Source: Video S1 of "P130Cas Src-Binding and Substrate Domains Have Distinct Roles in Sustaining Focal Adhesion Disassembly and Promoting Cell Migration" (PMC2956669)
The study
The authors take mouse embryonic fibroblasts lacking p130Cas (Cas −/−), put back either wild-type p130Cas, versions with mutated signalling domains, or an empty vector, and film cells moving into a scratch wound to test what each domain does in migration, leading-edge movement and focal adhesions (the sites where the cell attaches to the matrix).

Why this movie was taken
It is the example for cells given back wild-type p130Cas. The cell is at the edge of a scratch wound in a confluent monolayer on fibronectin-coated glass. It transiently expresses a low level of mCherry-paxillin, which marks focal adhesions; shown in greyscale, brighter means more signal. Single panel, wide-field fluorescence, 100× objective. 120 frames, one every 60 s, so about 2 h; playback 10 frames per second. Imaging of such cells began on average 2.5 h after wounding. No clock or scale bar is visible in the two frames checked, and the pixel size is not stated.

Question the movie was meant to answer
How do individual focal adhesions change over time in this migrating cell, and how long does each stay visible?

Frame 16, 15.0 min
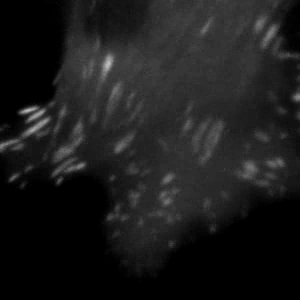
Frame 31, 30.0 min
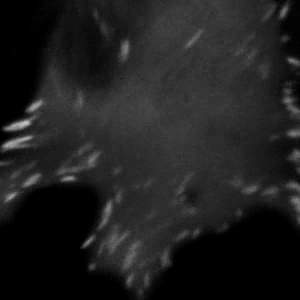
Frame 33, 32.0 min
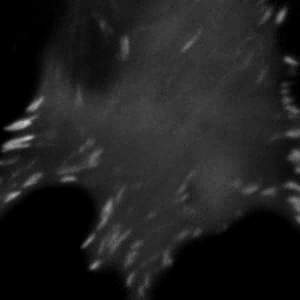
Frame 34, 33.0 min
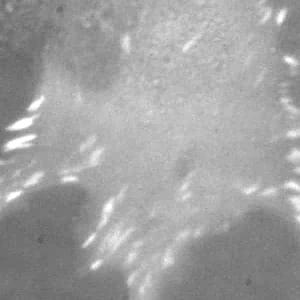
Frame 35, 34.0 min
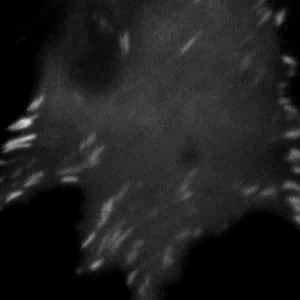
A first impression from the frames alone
A diffuse glow and a small dark void alternate in the same patch of cytoplasm, possibly dorsal ruffling followed by macropinosomes. Frames: a broad soft glow crosses the base of the lobe at about 17-23 min. A compact dark spot is present there at 30 min. A weaker glow lies beside the spot at 32 min, the spot is clear at 34 min, a glow returns at about 37 min, and a dark spot is again visible at 40-47 min before it fades. The notes treat the glow as out-of-focus haze and do not discuss the void. Established knowledge: a dorsal ruffle thickens the cytoplasm above the focal plane, and a fluid-filled macropinosome excludes cytoplasmic fluorophore. Rac activity, which p130Cas-Crk can promote, favours both. Inference: the cell may be taking up fluid behind a protruding front. Focus drift over one vacuole, or fluorescent debris floating above the cell, could look similar.

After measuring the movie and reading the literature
Migrating cell bulges, then a dark bubble appears
In one film of one crawling fibroblast, a hazy bulge that is probably the cell's own cytoplasm rises and falls three times behind the front, and a dark spot about 2 micrometres wide appears once as the second pulse ends, which could be trapped fluid but was not tested for uptake.

Whether this cell swallowed fluid cannot be tested here: the film has no fluid, membrane or actin marker, no height information, and is the only film of a p130Cas-rescued cell. What follows is one cell, three pulses of glow and one dark spot.

The cell has just thrown out a lobe when the cytoplasm behind it begins to glow. The glow builds over frames 17-21, is gone at 22, returns stronger at 23-27, and returns more weakly at 36-40. It is a smooth dome roughly 9 um wide, on a scale estimated from Fig 5, and shifts a few micrometres per minute.

The likeliest source is the cell's own cytoplasm heaped above the focal plane. If a fluorescent particle had drifted over, the light in the whole frame should have risen about one for one; it rose about 0.2. Four of five frame pairs balance gain against loss; one does not. In pulse 1 the left adhesions dim slightly as well, so part of the distant dimming there may be scaling or focus. In pulse 2 distant cytoplasm dims while those adhesions brighten. Paxillin at one frame per minute cannot tell an actin ruffle from a contractile bulge.

The dark spot is unmistakable from frame 28, up to 36% darker than its surroundings and about 1.8 um wide. Synthetic spots placed in frames 26 and 27 were found 40 times out of 40, and at trough frame 22 in 37 of 40, so a spot that strong was probably not there, although a shallow dip lies near the site in frames 19-24 and the test is poor in the earliest frames. It shifts away from the edge in frames 33-35, sits on the rim of the third glow at 37, is hidden, and returns at 40. The first reader's alternation is mostly one spot covered and uncovered: its onset follows one of three pulses.

A fluid vacuole is the simplest reading, and a new macropinosome a little under an even bet. Its step back toward the edge counts against, and an older vacuole carried in under the glow remains possible.

The one other film, a cell with both signalling functions disabled, also thickens transiently, so nothing ties this to p130Cas signalling. Its dark patch at frames 79-91 is a bridged notch.

The source paper prints the glow (Fig 5A, 20 min) and the spot (30 min) without marking or discussing them in the text read; Figs 6, 7 and S3 plot adhesions only. Ruffles closing into macropinosomes in embryonic fibroblasts are known (PMC4689489), and p130Cas phosphorylation drives ruffling (PMC2553404). Only the setting is new. Dextran with a membrane marker and faster z-stacks would settle it.

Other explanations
(1) Fluorescent debris overhead, about 8% for the glow. For: smooth out-of-focus dome that moves 20-40 px/min; pair 24 vs 22 gains net light. Against: added light predicts a total slope near 1; measured 0.15-0.23; repeated return to one region. Clipped blacks limit this.
(2) Whole-field focus change revealing one permanent vacuole, about 12% for the void, under 3% for the glow. For: left adhesion sharpness is lower at frames 19-22 (24-28) than at 28-35 (31-35). Against: sharpness is already 31-34 at frames 24-27, where no void is seen; 40/40 injected voids are found at 26-27.
(3) Display or per-frame scaling causing the distant dimming: plausible for part of pulse 1 (left adhesion contrast 48.6 at frame 20 vs 52.5 at 22). Disfavoured for pulse 2: upper cytosol falls to 46.7-48.3 while left adhesions read 61.6-64.6. It would not make a local dome.
(4) Hole through the lamella, about 10%. S2 shows a notch bridged by a veil (frames 79-91). Against: S1 void floor 20-27 versus 0 outside; interior onset; it moves. Blur may fill a small hole.
(5) Contractile or pressure bulge instead of actin ruffle, about one third of the glow probability; not separable with paxillin.
(6) Older vacuole moved in from thicker or higher cytoplasm, about 25%; not excluded, since the bright glow could hide its arrival.

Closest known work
Nearest: PMC4689489 (opened in passages): mouse embryonic fibroblasts, ruffles close into macropinosomes that then move toward the nucleus; plain YFP also looks brighter around new macropinosomes, attributed to more cytoplasm there. Same: cell type, thickening seen with cytosolic fluorophore, vacuole after ruffling. Differs: PDGF, phase contrast and membrane marker, no p130Cas manipulation.
PMC2553404 (passages): forced p130Cas phosphorylation activates Rac1 and increases ruffling. Differs: no vacuoles in the passages read.
PMC5481797 (passages): circular dorsal ruffles contract and collapse to macropinosomes, about 0.18 um/s. Differs: actin imaging, ring shape.
PMC8355319 (passages): colliding ruffles make macropinosomes, in macrophages, 3D.
PMC3737202 and PMC8236918: search openings only, not opened.
Left as new: only the setting, one unstimulated Cas-rescued cell at a wound edge. Search was limited to titles and abstracts.

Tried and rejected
Alternation: rejected; void and glow coexist at frames 33, 36, 37. Added fluorescent body: disfavoured by total slope 0.15-0.23, though one pair gains light. Absence of the void judged by z>6 alone: withdrawn for early frames, where 0/40 injected voids pass at frames 10-16; ranking and crops used instead for 22-27. The correlation of distant cytoplasm with glow (r = -0.84) is no longer used as proof, because scaling or focus could contribute in pulse 1. Transient detector: median 0.40 is set by edge motion, so only the strong peaks count (frames 18-27 and 37 in S1; 81-88 in S2). S2 void detector uninformative. 'Glow' values before frame 17 in a check are an adhesion cluster.

